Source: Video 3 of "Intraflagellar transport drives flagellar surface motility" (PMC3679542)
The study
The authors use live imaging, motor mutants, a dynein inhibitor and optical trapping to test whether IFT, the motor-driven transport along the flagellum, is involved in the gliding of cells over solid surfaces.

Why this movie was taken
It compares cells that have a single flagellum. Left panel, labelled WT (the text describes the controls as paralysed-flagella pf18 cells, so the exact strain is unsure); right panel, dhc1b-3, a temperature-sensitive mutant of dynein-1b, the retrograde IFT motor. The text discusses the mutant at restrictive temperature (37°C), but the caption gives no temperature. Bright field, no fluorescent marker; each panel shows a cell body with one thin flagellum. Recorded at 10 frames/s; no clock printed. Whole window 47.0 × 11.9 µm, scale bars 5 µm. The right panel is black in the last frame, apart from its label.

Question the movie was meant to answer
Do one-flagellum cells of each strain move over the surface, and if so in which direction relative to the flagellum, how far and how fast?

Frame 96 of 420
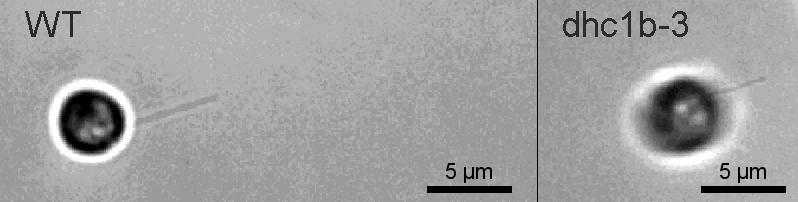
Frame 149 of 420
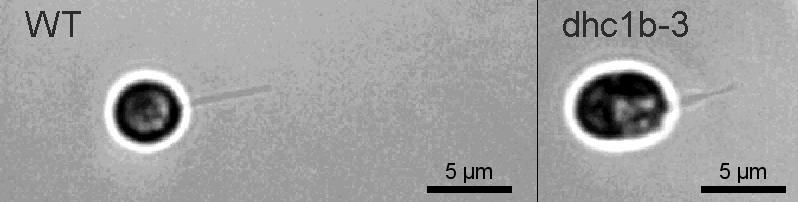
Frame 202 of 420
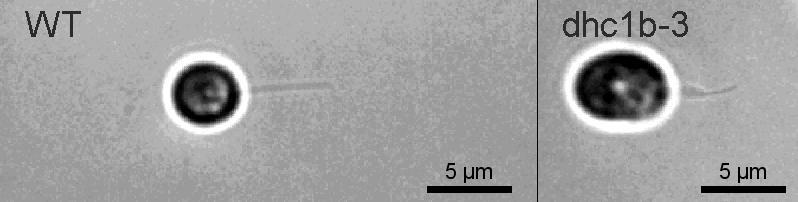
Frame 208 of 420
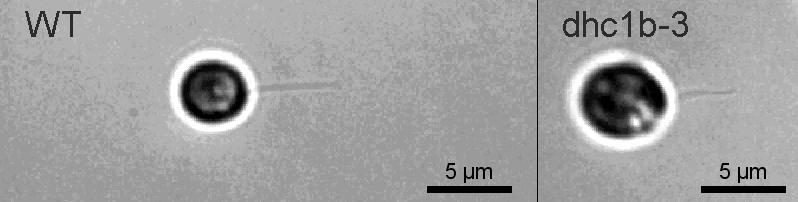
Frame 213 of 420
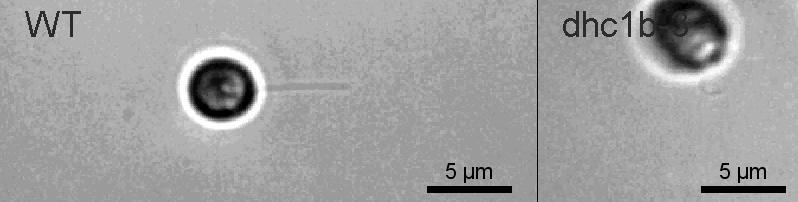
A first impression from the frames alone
The gliding flagellum seems to follow its own tip's track, as if on a rail, so steering happens at the distal end. Seen: in the contact sheets, where the tip had passed earlier, the shaft and base later lie within roughly 0.3-0.4 µm of the same line. In frame 300 the shaft lies on the tip path of frames 216-274. In frame 360 it lies mostly on the tip path of frames 300-336. This holds through a turn of about 45-50°. Inference: the shaft hardly slips sideways, so adhesion probably constrains it at several points along its length, and the tip's first contacts choose the heading. This says more than the notes' 'body follows with a lag', and argues against one pulling point with a freely swinging shaft. The tip path is only gently curved, so a rod slowly rotating about a distal point could look similar.

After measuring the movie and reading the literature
Gliding flagellum stays near its tip's track
In one turn of one gliding alga, the whole flagellum stays within about a tenth of a micrometre of the line its tip has travelled, which rules out its being swung or towed from its tip but cannot tell sliding along a rail from a nearly straight rod turning about its middle.

A gliding Chlamydomonas cell is pulled by motors inside a flagellum lying on the glass. The first reader saw that, in a turn, the flagellum seems to lie where its tip has been, and inferred several contacts and steering at the tip.

The observation holds, in one turn of one cell. After removing 140 repeated frames, the traced shaft lies within 0.07-0.10 µm rms of the tip's path over about 4 µm, or 0.11 µm using only earlier tip positions.

The cause is less clear. Closeness means little on a gentle curve, so I compared it with synthetic flagella traced the same way. After frame 200, a rod pivoting near its tip should carry its base 0.15-0.34 µm outside, and a rod towed by its tip 0.35-0.75 µm inside; the measured mean is 0.004 µm. Near-tip pivots fit best in only 10 of 140 frames and towing in none. These two are rejected for this turn.

A true rail is not established. A straight rod turning about its middle fits equally well frame by frame (rms 0.087 against 0.088 µm) and is best in 77 of 140 frames, the rail in 49. Before frame 200, straight rods with a pivot 2-3 µm behind the tip win 52 of 63. Proximal offsets also change sign, +0.14 then -0.13 µm, and partly cancel in the mean. In favour of the rail, the shaft becomes curved as the turn proceeds, averaging 0.0445 per µm against 0.050 for the path, with almost no sag; a straight rod predicts neither.

So sideways resistance appears centred mid-shaft. Spread contacts would do this, and so might one central contact; bright field cannot show which. The paper's evidence is divided: the text says trains pause uniformly along the flagellum, but Fig. 5C peaks at the tip and one example shows a dominant fixed spot.

Tip steering is only suggested, by one pause near frames 240-268 when the distal part bent before the cell went that way. Small tip deflections are not detectably passed down (r = 0.06), and the cell also turned with a straight shaft at frames 91-121. Of two other movies, Video 2B agrees over a weak turn, while Video 5 includes about 0.6 µm of sideways slip.

The paper draws this path in Fig. 2C without measuring it. Microtubules simulated on motors follow their leading tips (PMC8866476). This is a measured case of a known kind. Interference reflection over many sharper turns would separate rail from pivot.

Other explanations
1. Straight rod with one effective pivot mid-shaft (single central contact or even drag): equal rms to the rail after frame 200 (0.087 against 0.088), best in 77 of 140 frames, and with the 2.9 µm pivot best in 52 of 63 frames before. Against: predicts sag 0.083 µm and zero curvature; measured 0.012 µm and 0.0445 /µm. ~40%; not excluded.
2. Distal pivot (the reader's named refuter): best in 10 of 140 frames (five of seven in the last block favour neither rail nor mid-pivot clearly: rms 0.068 against 0.097 and 0.087); base should lie 0.15-0.34 µm outside, measured 0.004. Rejected overall, ~3%.
3. Towed from the tip: 0 of 140 frames after 200; 3 of 63 before. Rejected, ~2%.
4. Flagellum with a bend of its own sliding along its axis: a constant bend is excluded, as curvature rises from ~0 to 0.04-0.08 /µm; a self-made or rolling bend that matches the path is not. ~10%.
5. Artefact: repeats removed, pauses stable, synthetic rail recovered at 0.044 µm rms, wrong models recognised. The printed '5 µm' label disturbs some traces near frames 381-395, and spline smoothing of the path penalises the rail somewhat. ~3% for the offset itself.

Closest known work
PMC8866476 (passages opened) is nearest: in simulations, microtubules gliding on kinesin 'followed the trajectories of their leading tips', and theory has the tip's shape freeze once it binds. It also reports fluctuation extending beyond the tip, past 2-3 motors. Same geometry; differs in being a bare filament, simulated. Left as new: the first measured offsets I found for a real flagellum pulling a cell, and rejection of near-tip pivot and tip towing.
PMC3679542 (source, opened in part): same cell with drawn path; gliding-assay analogy; no slip analysis.
PMC12021028 (passages opened): gliding without FMG1; nothing on paths in what I read.
PMC13056149 (abstract opening only): diatoms switch contact sites to alter path curvature.
Searches in checks gave no measurement in Chlamydomonas. Older closed papers were not readable.

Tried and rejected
My first draft said only the rail fits; the frame-by-frame comparison came out against that, and the claim is withdrawn. First Video 2B trace locked onto the drawn arrows; replaced in a check. Passing small distal wobbles down the shaft: r = 0.06 after removing the trend; no positive control, so no support either way. The reader's 0.3-0.4 µm tolerance cannot discriminate: rejected models deviate by 0.15-0.35 µm at the base.

